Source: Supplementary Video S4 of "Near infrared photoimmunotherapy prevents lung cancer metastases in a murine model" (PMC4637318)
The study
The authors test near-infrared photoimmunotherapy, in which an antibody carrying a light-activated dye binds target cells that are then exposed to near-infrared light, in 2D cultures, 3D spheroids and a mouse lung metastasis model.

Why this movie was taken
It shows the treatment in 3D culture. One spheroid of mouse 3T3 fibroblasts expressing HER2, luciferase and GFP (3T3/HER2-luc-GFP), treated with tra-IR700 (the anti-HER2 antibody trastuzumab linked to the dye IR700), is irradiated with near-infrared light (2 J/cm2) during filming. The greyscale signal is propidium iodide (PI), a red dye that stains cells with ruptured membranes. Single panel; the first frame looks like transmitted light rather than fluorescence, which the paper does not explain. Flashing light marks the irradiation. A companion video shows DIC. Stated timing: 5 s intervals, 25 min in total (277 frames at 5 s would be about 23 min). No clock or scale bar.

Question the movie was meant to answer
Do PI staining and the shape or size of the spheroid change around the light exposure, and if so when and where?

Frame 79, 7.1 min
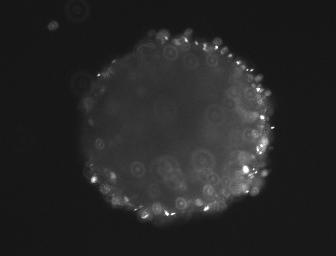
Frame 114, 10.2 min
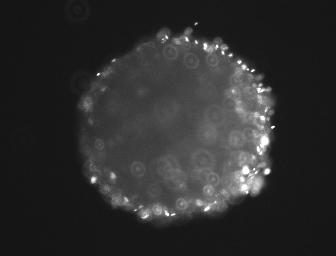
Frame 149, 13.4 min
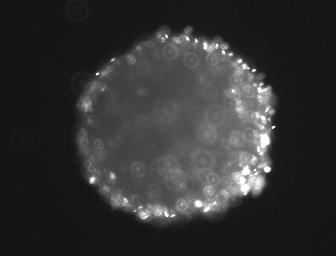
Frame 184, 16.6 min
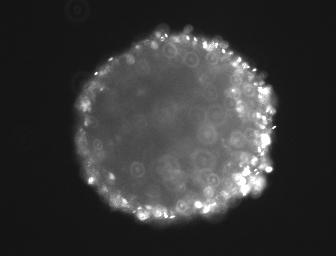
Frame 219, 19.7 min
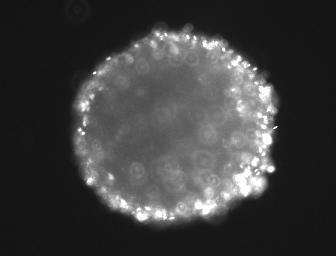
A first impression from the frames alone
The expansion could be released tension or flattening and not only water uptake. Seen: rim cells move outward on all sides by about 7%, inner bodies spread nearly as much, the tissue stays cohesive, and growth continues while the shell is already PI-positive. A blurred ringed body out in the medium keeps its place, which argues against stage drift. Established: fibroblast aggregates carry actomyosin tension, and surface tension keeps them round. Inference: killing a contractile shell could let the tissue spring outward, or a softened spheroid could sag under gravity and widen in projection without gaining volume. Widely leaky cells are also less able to sustain ordinary osmotic swelling, although trapped macromolecules could still draw in water.

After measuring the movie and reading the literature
Dying spheroid balloons outward; cause not settled
After light treatment one ball of cells widens evenly by about 7% and a second by about 2%, which fits water swelling of the dying outer cells better than a sudden release of tension, but height, water and tension were never tested in these spheroids.

What cannot be settled comes first. Separating water uptake, released tension and flattening needs spheroid height, dextran and a contractility inhibitor. None was used, and the movies show projected width only.

The expansion itself is real. In S4, 66 of 66 inlier bodies moved outward between frames 56 and 277; stretch was 7.4% vertically and 7.2% horizontally. Inner bodies spread 5.7%, outer ones 7.1%. The tracker recovers an artificial 7% dilation, reads under 0.5% when the image is only brightened, and the ringed body in the medium stays put. 

It repeats in 1 of 1 other spheroid, more weakly: S3 ends at +2.0%, with 69 of 85 tracks outward and one side not moving out. S3 first contracts by 0.45%, starting at the flash. That contraction was not shown in S4, where early signal is dim. No untreated spheroid was filmed.

Two measurements speak against a prompt elastic recoil: the S4 rate rises from 0.09 to about 0.59% per minute, and S3 shrinks before it grows. Gradual death could still release tension gradually. S3's later rate is level, which slow creep would also give. 

Water uptake is favoured by three things. The outer 10 pixels of S3 become 17-38% more transparent, more than tissue 30-50 pixels deep (7-15%); this is graded, and leaked contents could contribute. The one DIC-filmed single cell inflates a bleb with no tissue around it. And in single 3T3-HER2 cells with the same conjugate, water flows in and dextran prevents swelling (PMC5354669). Against it, those cells finish swelling in minutes and the S1 bleb slows, while both spheroids keep growing.

The reader's argument from inner bodies is weak: if they are defocused surface cells, a thickening shell spreads them by the same fraction (inference). 

The source paper already says the spheroid 'immediately expanded', calls it ballooning, and Fig. 2B shows a PI-positive shell round a GFP core; Fig. 1 covers 2D cells. I found no size plot or mechanism. 

Verdict: water-driven swelling about 68%, flattening about 15%, tension recoil as main driver about 10%, artefact or other the rest. What remains new is the measurement and a small early contraction in one spheroid. Interest is low.

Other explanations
1) Flattening of a softened body under gravity, about 15%. Needed test: height; cannot be run on projected movies. For: only width is seen; steady creep fits S3's linear phase; constant-volume sag of about 14% in height would give S4's width. Against: does not predict paler outer cells or S3's initial contraction. The ring-diameter attempt was inconclusive. 
2) Elastic release of shell tension as main driver, about 10%. Needed tests: blebbistatin, cutting; none possible here. For: aggregates are contractile (established); gradual death could release tension gradually, which would also give a rising rate. Against: a prompt recoil should be fastest first, but S4's rate rises about sixfold and S3 first contracts (1 of 1 spheroid where that interval could be tracked well). Weaker shell resistance as a helper to swelling is not excluded. 
3) Drift, brightening or threshold halo in S4, under 3%: controls in a check. 
4) Extra light dose from continued fluorescence excitation making S4 larger than S3, or plain spheroid variation: untested, n=1 each.

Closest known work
PMC4637318 (source, opened in passages): same expansion reported, not measured. PMC5354669 (opened in passages): nearest mechanism; same cell type and conjugate, water inflow and dextran block, but in single cells. PMC5732807 (opened in passages): 3T3/Her and MDA-MB468 single cells, volume up to 30% greater before rupture. PMC8269338 (opened in passages): IR700 minibody, swelling in monolayer and killing of spheroids; no spheroid expansion or tension in the passages found. PMC8637197 (keyword query only): no match for swell, expan, loosen, tension. PMC7708487 (search opening only, not opened): mechano-osmotic model of spheroid volume. What is left as new: the measured size and time course in two spheroids and the small early contraction in one; no tested mechanism. Eight searches found no test of tension or sag after photoimmunotherapy.

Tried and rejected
Fixed-threshold and normalised outlines in S4 (biased by brightening). Defocus-ring diameter as a height gauge (four of nine followed and flat or nearly so, others lost). Automated S1 bleb width (failed after frame 75), so widths are read from the kymograph. Early S4 tracks, frames 26-56: +0.56% vertical, -0.22% horizontal from 27 dim bodies, so an early contraction like S3's is not shown in S4. My first statement that S3 tissue deeper than 30 px 'barely changes' used a fixed outline; following the tissue gives +13% at 30 px and +7% at 50 px, so it is withdrawn. 'Accelerating without plateau' is withdrawn as a general claim: S3's rate levels off.

